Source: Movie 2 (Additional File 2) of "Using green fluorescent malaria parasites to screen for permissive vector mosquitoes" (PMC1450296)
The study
The authors feed Anopheles mosquitoes on mice infected with the rodent malaria parasite Plasmodium berghei expressing green fluorescent protein (GFP), then look for fluorescent parasites in intact mosquitoes and dissected organs, and film sporozoites in the haemolymph (the insect's body fluid) and salivary glands.

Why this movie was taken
It is part of the live imaging of sporozoites in the haemolymph. It shows the tibia (a leg segment) of an infected Anopheles stephensi, immobilised for microscopy (the methods describe gluing mosquitoes to a glass slide). One greyscale fluorescence panel: GFP marks the sporozoites; in the companion wing images, mosquito tissue is also visible by autofluorescence. The caption gives 1 frame per second and a length of 74 s, taken here as real time; the file has 254 frames but only about 74 distinct ones, so many are repeats. No clock or scale bar is visible in the frames shown. The parasite strain (NK65 or ANKA) and the day after the blood meal are not given for this movie.

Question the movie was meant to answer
How do sporozoites behave in the haemolymph of a living mosquito's leg, and do they change position over time?

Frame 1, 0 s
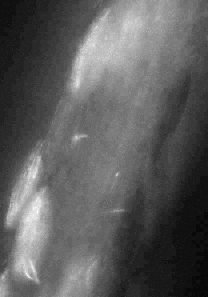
The tibia is a cuticle-walled tube filled with haemolymph, and *Plasmodium berghei* sporozoites have reached it. In an infected mosquito, sporozoites form in oocysts on the midgut wall, escape into the open body cavity and are spread by haemolymph, which bathes the tissues directly and also enters the legs. Those that meet the salivary glands can invade them and be transmitted; parasites in a leg are probably swept there by circulation, away from that target. Sporozoites are slender, curved cells that can bend, and on a surface they can glide by using an actin–myosin motor to pull adhesins rearward. The movie can therefore test whether they are carried by fluid, stay put, or move themselves.

At this moment the leg holds about half a dozen candidate parasites. On the side with the scales lie a bent, GFP-bright body and, over the lower scale, a brighter V that is probably two sporozoites. Toward the opposite side are a bright point with a faint tail, probably a sporozoite tilted toward end-on, a thin straight one, and a blurred slender one further along. Their differing orientations show no common alignment with the leg axis. The larger, ridged bright plates along the edge are probably autofluorescent cuticular scales, and the diffuse glow is probably cuticle and underlying tissue. One frame cannot tell whether the parasites are drifting, attached or active.

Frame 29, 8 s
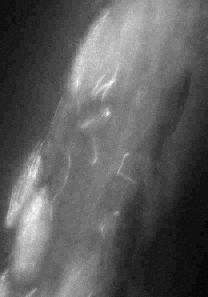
The sporozoites are being carried along the leg in two opposing streams, and the carrying flow already stops and starts. On the side with the bright scales, the bent parasite travels down the edge past them, and a loose group then arrives behind it from the same end. These cells keep different orientations and mostly cover half to nearly one body length per second, faster than typical gliding on surfaces (about 1–2 µm/s), then halt together between 3 and 4 s and again between 6 and 7 s. Separate cells that stop and restart together point to haemolymph flow as the carrier.

Along the opposite side, parasites move the other way: three shift together in the first second, then slow to a near standstill. Two of them come to lie with their ends meeting or overlapping, and the third creeps up behind, with a small step while the other stream is halted at 3–4 s. In insect legs a longitudinal septum can divide the lumen into two sinuses that join distally, giving countercurrent flow (PMC4094452); this would explain the two streams, though no partition is visible here. The slowdown may reflect weak flow or contact with tissue.

Several parasites change curvature, through active flexing or tumbling. The point with a faint tail proved to be a slender cell, and the V moves off the lower scale, as sporozoites would.

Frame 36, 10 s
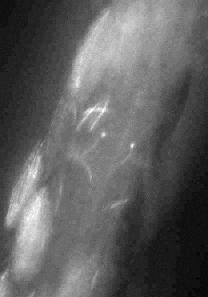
Haemolymph transport remains stop-and-go, and this time the two opposing streams speed up together. In the first second, parasites on the scale-bearing side advance only about a third of a body length or less, while the end-to-end pair and the parasite behind it barely move. In the next second the overlapping cluster is carried most of a body length along the leg. Across from it, the pair separates and its brighter member shifts the opposite way, the parasite behind it advances and swings round, and another comes in from the same end.

That shared acceleration could come from one pulsatile source, such as heart or accessory pumping or muscle movement. It is a single coincidence, however: at 3–4 s one stream stepped forward while the other was halted, and one frame per second cannot resolve the rhythm. The pair's release makes lasting attachment an unlikely reason for its earlier pause.

Two sporozoites now show a bright point with a fainter tail, probably because one end curves along the viewing axis. One acquired this shape during the interval, so it tilted or flexed; active bending and passive tumbling remain indistinguishable.

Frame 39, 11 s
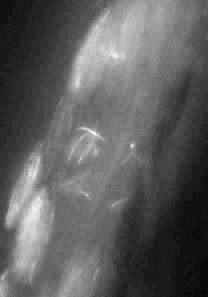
Haemolymph flow now carries parasites strongly along the scale-bearing side while the opposite stream almost stalls. The sporozoite cluster advances about one body length in this second (roughly 10 µm/s if these cells are 10–15 µm long). The faint pair ahead shifts by a similar amount, and another parasite appears behind them from the same end. Such joint displacement fits flow rather than individual gliding.

Across from them, the parasite with the bright tip keeps that tip in place while the fainter part below it now looks forked, either because a second cell overlaps it or because its tail moved. Its neighbour shifts little but becomes more curved. Slack flow explains both, though brief tip contact with tissue is possible.

The streams therefore need not pulse together, so they may be driven or resisted differently. Within the cluster, two cells stay roughly parallel while the crossing one swings round, through uneven flow, contact between cells or active bending.

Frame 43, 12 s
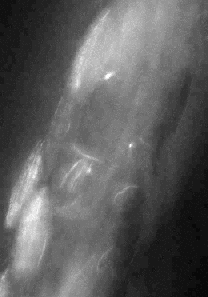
Haemolymph keeps carrying sporozoites along the scale-bearing side at nearly the previous rate, and the return stream has picked up again. The cluster and the parasite following it each advance roughly three-quarters of a body length. The two parallel cells hold their spacing, as expected for passengers in the same fluid layer.

Across from them, the curved neighbour advances about a third of a body length and the parasite behind it also moves up, yet the bright tip stays almost fixed while its fork disappears. Slack flow alone no longer explains that tip. It is probably touching tissue or sitting in a sheltered pocket, and the lost fork branch fits a second cell moving away.

The crossing cell's arc flattens and slightly reverses, which a rigid crescent could do by rolling. The follower shortens to a compact rod, probably by tilting. The neighbour's new S-shape is harder to get from one rigid crescent, so it hints at flexing, unless two cells overlap.

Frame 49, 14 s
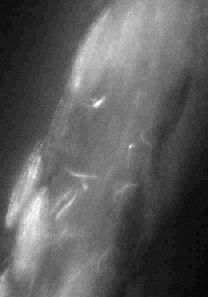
Haemolymph slows and then speeds up on the scale-bearing side while the opposite stream nearly stalls. The sporozoites closer to the scales, including the parallel pair and the follower, move about a third of a body length in the first second and about twice that in the next. Across from them, the neighbour and the parasite behind it barely move, so the two streams again fail to pulse together.

The carrying flow is probably sheared. The pair outruns the compact spot nearer the leg's middle, opening a gap. The crossing cell turns more squarely across the leg because its scale-side end advances farther. Slower fluid toward the opposing stream would produce this without any active turning, though depth differences may contribute.

The bright tip remains fixed with its tail trailing below, strengthening the case for contact or shelter. The neighbour reads as a simple arc, then looks kinked again without advancing; flexing is possible, but tilt, focus or overlap could also explain it.

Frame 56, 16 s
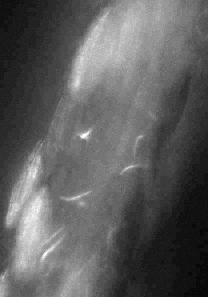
Haemolymph surges in the return stream and then stalls, while the stream on the scale-bearing side keeps running and speeds up. In the first second the kinked neighbour, the parasite behind it and a faint one ahead each advance about three-quarters of a body length. In the next second they stop or slip back very slightly together, a shared hesitation that points to fluid, perhaps a brief pressure reversal, rather than individual motility.

The bright-tipped parasite moves with the surge by about half a body length, so its tip was not lastingly attached; weak contact or shelter remains possible. It now shows a hook, supporting my earlier idea that one end curved along the viewing axis. Rolling could reveal it, and could also turn the neighbour's kink into a smooth arc.

Opposite, the parallel pair again outruns the crossing cell, whose scale-side end now leads. That continued rotation strengthens the case for shear.

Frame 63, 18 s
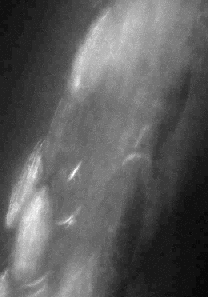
Haemolymph still carries sporozoites both ways, but at speeds that vary within a single stream. Near the scales the parallel pair advances about half a body length or slightly more each second and the follower does much the same, while the crossing cell manages only about a quarter to a third. The follower therefore closes on it, although both lie toward the leg's interior, so depth probably matters as well as distance from the wall.

The crossing cell tilts further toward the leg axis as its scale-side end leads, and overlaps the compact spot. The pair instead turns more crosswise and looks more curved. Opposite rotations fit a channel whose flow is fastest between wall and midline, with drag on both sides, though rolling crescents could contribute.

The follower blurs, then sharpens into a rod along the leg, probably by tumbling through focus. The return stream recovers only to a creep; the hooked parasite there straightens and fades, which tilt explains without active flexing.

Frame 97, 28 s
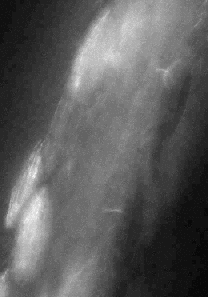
The haemolymph clears its earlier passengers past the scales, while the return stream creeps, makes a strong surge and then stalls. The trailing sporozoite drifts toward the scale side, draws level with the crossing cell and probably overtakes it by 23 s, as expected if it entered a faster lane. The slower cell swings nearly parallel to the leg axis, further supporting shear. Both have left by 28 s, when a faint, probably out-of-focus parasite is following the same route.

Across the leg, the curved parasite shifts less than a body length over about 5 s. Between about 24 and 27 s it is then swept on, probably by about two body lengths in two seconds, and becomes part of a branched group, most likely overlapping sporozoites. Other parasites come in behind in the same surge, which has no equal so far in this stream, while the scale-side stream keeps running. The group and a newcomer then slip back slightly together while the faint parasite opposite keeps advancing. This repeats the surge-and-recoil seen around 15–16 s, suggesting intermittent pumping or muscle squeezing; neither is visible, and the rhythm remains uncertain.

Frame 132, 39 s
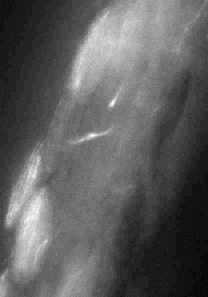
Haemolymph delivers a new batch of sporozoites along the scale-bearing side in two bursts with a creep between them. Around 30–32 s the stream covers about a body length per second. A crescent, a long arc and a third parasite then creep forward by less than half a body length each second until about 37 s, jump together by most of a body length in a single second, and fall back to a creep. Such synchrony across separate cells again indicates flow.

The arc is about twice the length of its neighbours and brightest mid-length, so it is probably two sporozoites overlapping end to end. They stay together through the second burst, perhaps adhering, while the arc flattens and its scale-side end leads, as shear would produce.

Across the leg, the lone parasite gains only about two-thirds of a body length overall. It advances with the first burst, hovers, then jumps by about two-thirds of a body length near 35 s, when the scale-side stream is slowest; a fainter parasite ahead jumps with it. Both then slip back over the next three seconds. A pressure pulse might speed one stream while briefly opposing the other, but the slip begins before the second burst and outlasts it, so the match is loose and the source remains unseen.

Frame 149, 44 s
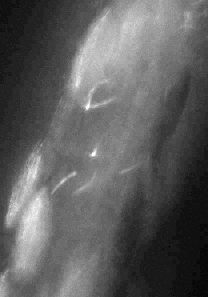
Haemolymph again drives the two streams out of step. Sporozoites on the scale-bearing side creep, surge until 42 s, nearly stall by 43 s, then surge again. Across the leg, a faint parasite slips back slightly while that side runs, then jumps forward by half a body length or more during the stall. This strengthens the pressure-pulse idea, but by 44 s both streams advance together, so they are not strictly alternating. The pump or muscle responsible remains unseen.

The long arc resolves into two sporozoites, first offset at 40 s and clearly separate by 42 s. That confirms overlap and argues against the adhesion I suggested. Both then swing toward the leg axis, scale-side ends leading, as shear predicts.

The tailed parasite behind them shortens to a bright spot while still travelling, probably by tipping toward end-on. A new V-shaped pair follows, most likely two crescents crossing at one tip; whether they are attached is unclear.

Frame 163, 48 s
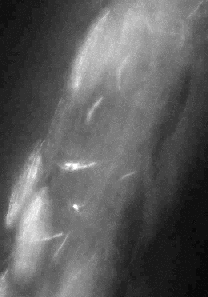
Haemolymph on the scale-bearing side runs, nearly stalls by 47 s, then surges again, and all its sporozoites follow. The V-shaped pair and the compact spot ahead of it each cover about three-quarters of a body length in the first second, a quarter or less in the third, then more than half. Two more parasites arriving behind slow with them.

Across the leg, the lone parasite makes no headway and slips back slightly. It did not jump forward during the stall, which weakens the pressure-pulse pairing; the streams look only loosely coupled.

The two leading cells rotate oppositely: the inner one swings toward the leg axis, while the one passing the scales turns crosswise because its wall-side end lags. This supports flow that is slowed near the wall and fastest farther in.

The V collapses into a bright bar, yet its two cells stay together, so they may be adhering. Tilting out of the focal plane could close the V, though hinging or flexing remains possible.

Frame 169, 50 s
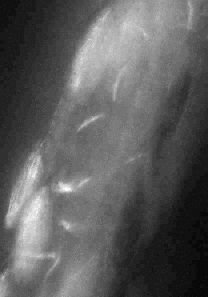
Haemolymph now keeps the scale-side stream running steadily while the return stream releases a sudden surge. The sporozoites passing the scales, including the V-shaped pair and compact spot, advance about a third of a body length each second. Across the leg, the lone parasite gains nothing in the first second, then jumps by roughly its visible length. A faint parasite further up that side probably shifts by a similar amount and comes into focus, as fluid transport would predict. Because the scale-side stream does not pause, the pressure-pulse pairing weakens further.

The trailing rod and the cell crossing the scales both turn more crosswise, their inner ends leading, which again fits drag near the wall.

The V partly reopens without its cells separating, so tilting or flexing remains possible. Meanwhile, the two leading parasites, previously apart, converge until their tips meet or overlap, and the inner one now looks curved, probably after rolling. V shapes can therefore arise by chance alignment, so the pair's persistence only suggests adhesion.

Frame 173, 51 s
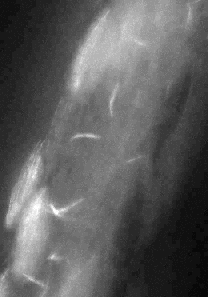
Haemolymph surges along the scale-bearing side while the return stream stalls again. The V-shaped pair, the compact spot and the leading parasite each advance about three-quarters to one body length, at least double their recent pace, whereas the two sporozoites behind them cover only about half. Fluid may speed up through a narrower passage beside the scales, or the cells may lie at different depths. Across the leg, the lone parasite sharpens but holds the place its last jump reached, so the streams again show no shared beat.

The V opens fully as its bright bar resolves into a short arm, making tilt and refocusing the likeliest cause of its earlier closing. Its two cells stay joined at the tip even through the surge, which modestly strengthens adhesion, although lying in one fluid layer could also hold them together.

The arc behind and the cell leaving the scales both rotate with their inner ends advancing farther, as drag near the wall predicts.

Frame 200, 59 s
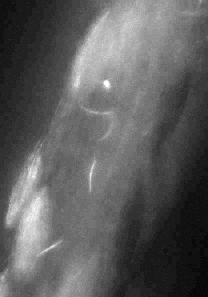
Haemolymph keeps delivering sporozoites past the scales in bursts: the scale-side stream nearly stalls by 53 s, surges in the next second, slows, then surges again by 59 s. Across the leg, what is probably the same lone parasite slips back slightly while the first of these surges begins, then jumps by most of a body length in the second after it, by about 55 s, and gains only about a quarter during the later surge. The streams can therefore advance together, but their peaks need not coincide, so their coupling remains loose.

The arc nearer the scales outruns the inner crescent, widening their gap. Its inner end leads at first, then its scale-side end does, so wall drag alone no longer explains the turning; it probably entered a faster lane beside the scales. Its curvature also reverses, as a rolling rigid crescent's would.

The V's short arm swings round its junction by 52 s, suggesting hinging or crossing cells rather than tilt alone. Its arms still meet at about 54 s, after the surge, just before the group leaves. That long contact favours weak adhesion, but shared transport in one fluid layer is not excluded.

New arrivals include two touching or overlapping arcs and an intensely bright spot, probably a sporozoite viewed end-on, its GFP stacked along the viewing axis.

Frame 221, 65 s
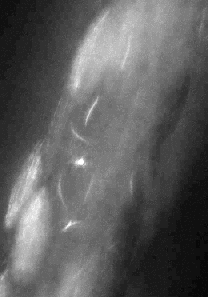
Haemolymph in the two streams runs in alternation over this interval, reviving the pressure-pulse pairing I had weakened. On the scale-bearing side, the bright spot advances about one body length by 61 s, while a faint parasite across the leg slips back. The scale-side sporozoites then nearly stop and recoil together slightly by 63 s, just as new parasites appear in the return stream. One gains about a body length by 64 s, then halts as the scale-side stream surges. A pump or muscle contraction could push fluid into one channel and briefly oppose the other, but this coupling has not held throughout.

The two touching arcs stay tip to tip until 64 s, then come apart in the surge, so they were overlapping or only weakly attached. The bright spot stays compact through both surges, weakening my end-on reading, since shear should tip such a cell; a curled parasite or small clump is possible. The bright forked body ahead may be overlapping cells or one tilted crescent.

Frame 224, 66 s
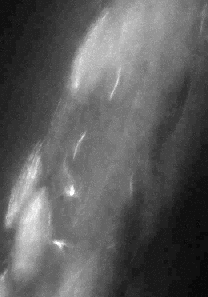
Haemolymph surges again along the scale-bearing side while the return stream stands still. Most sporozoites near the scales advance about one body length in this second (roughly 10–15 µm if these cells are that long), keeping their order, whereas the lone parasite across the leg stays in place. This fits the pressure-pulse pairing, although a stalled return stream does not by itself show that the two are linked.

The forked body covers only about two-thirds of a body length, and its inner part swings forward relative to its scale-side end, as drag near the wall would predict. A separate arc that trailed the bright spot by most of a body length swings toward the leg axis, blurs and closes on the spot until the two nearly touch. Unequal flow lanes can therefore bring parasites together without adhesion. The forked body now shows a short spur and a faint trailing arm, favouring overlapping or attached parasites over one tilted crescent.

The bright spot stays compact through another surge but changes from broad to upright, so a tumbling curled cell or small clump now looks likelier than a sporozoite seen end-on.

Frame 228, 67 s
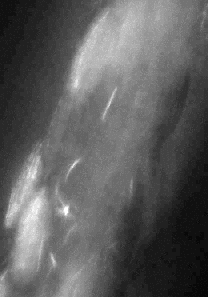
Haemolymph keeps the scale-side surge going, perhaps slightly slower, while the return stream stays stalled. The rod, the curved cell ahead of it and the bright spot each advance about two-thirds to nine-tenths of a body length in the same order, whereas the lone parasite across the leg hardly moves. A thin streak along the scale edge probably shifts farther than any of them. If it is a single sporozoite, a fast lane close to the scales is again likely, and simple wall drag cannot explain every speed.

The bright spot travels with a curved arm that now sharpens and reaches it. This arm is most likely the separate arc that trailed the spot at 65 s, so it is a second sporozoite that caught up and not evidence that the spot itself is a clump. A fainter flare lies on the spot's scale side, so the spot's own make-up stays open: a curled cell, a tilted one or a few overlapping cells.

The forked body becomes a dimmer, single short rod lying more along the leg. Overlapping cells may have separated, but I gave too little weight to one tilted crescent turning. The rod behind straightens as the curved cell ahead of it bows more, which rolling rigid crescents could produce without flexing.

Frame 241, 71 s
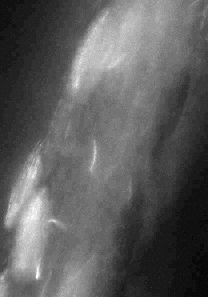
Haemolymph on the scale-bearing side winds down unevenly while the return stream stays stalled. The rod, the arc and the bright spot take a long step by 68 s, a short one by 69 s and a longer one by 70 s, then all but stop. Across the leg, the lone parasite holds its place, then fades and perhaps slips back slightly. It gains nothing when the opposite flow stops, which again weakens the pressure-pulse pairing.

The arc's inner end swings forward while its other end lags beside the scales, as wall drag predicts. By 70 s a short, bright rod lies where flow should have carried the bright spot. If it is the same object, I dismissed the end-on sporozoite too readily, since tipping would lengthen it; the arm may have been an overlapping cell.

The mid-leg rod becomes curved between 70 and 71 s with almost no displacement. Slack flow makes passive turning somewhat less likely and flexing more plausible, but a rigid crescent rolling about its long axis remains possible.

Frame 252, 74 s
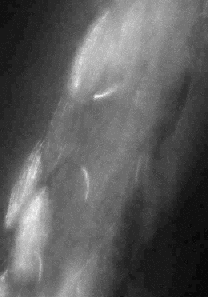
Haemolymph surges once more along the scale-bearing side, then slows to a creep as the return stream picks up. By 72 s the mid-leg crescent, the arc beside the scales and a parasite coming into focus behind them advance together by roughly half to one body length; each then moves much less per second. Across the leg, the lone parasite slips back slightly during the surge, then gains about a third and then half of its visible length. This revives the pressure-pulse pairing, though earlier mismatches still make it intermittent, and no pump or contracting muscle is visible.

The arc swings along the leg with its inner end leading, as wall drag predicts. The crescent keeps nearly the same curvature from 72 s, so I now find flexing less persuasive than a rolling, rigid cell.

Overall, these sporozoites change position mainly by passive transport, which can spread them through the body; gliding is not clearly shown, but slow movement could be hidden by flow.

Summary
Haemolymph in this tibia carries *Plasmodium berghei* sporozoites in two opposing streams, one beside the scales and one along the opposite side. Parasites probably entered the leg from the body cavity after leaving midgut oocysts. Separate cells move together in each stream from the first seconds.

Transport was stop-and-go. The scale-side stream averaged a little under half a body length per second, with surges of about one body length around 10–12, 31, 37, 51, 54, 59 and 65–67 s and near-stalls at 4, 7, 43, 47, 53, 62–63 and 71 s. The return stream was nearly still in about two-thirds of the one-second steps. It moved in jumps, notably at 15, 35, 42–44, 50, 55 and 63–64 s, its largest carrying parasites about two body lengths around 25–26 s, and it sometimes slipped back. The streams sometimes alternated and sometimes advanced together; over the whole movie their speeds were not correlated, and no pump was seen.

Fresh parasites kept replacing those that left, including a V-shaped pair at 42 s and touching arcs and a bright spot at 59 s. Many cells turned as they travelled, as expected in sheared flow. Most apparent shape changes could be rolling, tilting or overlap of crescent-shaped cells. At 74 s transport continued, slowly.

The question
Sporozoites in the leg clearly change position, mainly because haemolymph carries them. The frames from 10–12, 37–38 and 65–67 s show this best: neighbouring cells, differently oriented, advance together by up to about a body length per second while parasites opposite stall or move the other way. Shared halts at 3–4 and 6–7 s and shared recoils near 16, 28 and 63 s also point to fluid.

The movie answers the behaviour question only partly. No cell was seen to attach lastingly: the bright tip held at 10–14 s moved by 16 s, and the return-side parasite that paused from 64 to 72 s moved on when the flow resumed. This differs from the companion wing movie, where stuck sporozoites hold their place while others pass. Gliding and flexing are not clearly shown, but flow, focus changes and one-second sampling could hide them. One leg segment cannot show whether parasites later reach the salivary glands.

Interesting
1. The two streams are separated by a strip about half a body length wide that parasites hardly enter, and they pulse irregularly and recoil. In insect legs a longitudinal septum can form two countercurrent sinuses, and the driver of that flow is unclear in most cases (PMC4094452), so a hidden septum is likely here. Heart reversal, which averages 19 times a minute in *Anopheles gambiae* (PMC2944847), abdominal contractions or leg muscles could drive the pulses. I am confident of the opposing flow, fairly confident of the partition and unsure of the driver. High-speed imaging of injected beads together with heart and leg muscles, plus leg histology, would test this.

2. Neighbouring sporozoites travel at different speeds and rotate (14–18, 51–59 s). Uneven flow lanes could disperse parasites and sometimes press them against tissue. I am moderately confident of shear; depth and possible flexing complicate it. Three-dimensional tracking of live sporozoites, immobilised sporozoites and beads would separate flow from motility.

3. Some sporozoites travel in contact: the V-shaped pair persisted from about 42 to 54 s, through several surges, whereas the touching arcs of 59 s parted by 65 s and a separate arc caught up with the bright spot at 66–67 s. Weak adhesion could let parasites travel in groups, but flow alone also brings cells together, so my confidence is low. Fast volumetric imaging of mixed two-colour parasites, comparing contact times with chance encounters, would test it.

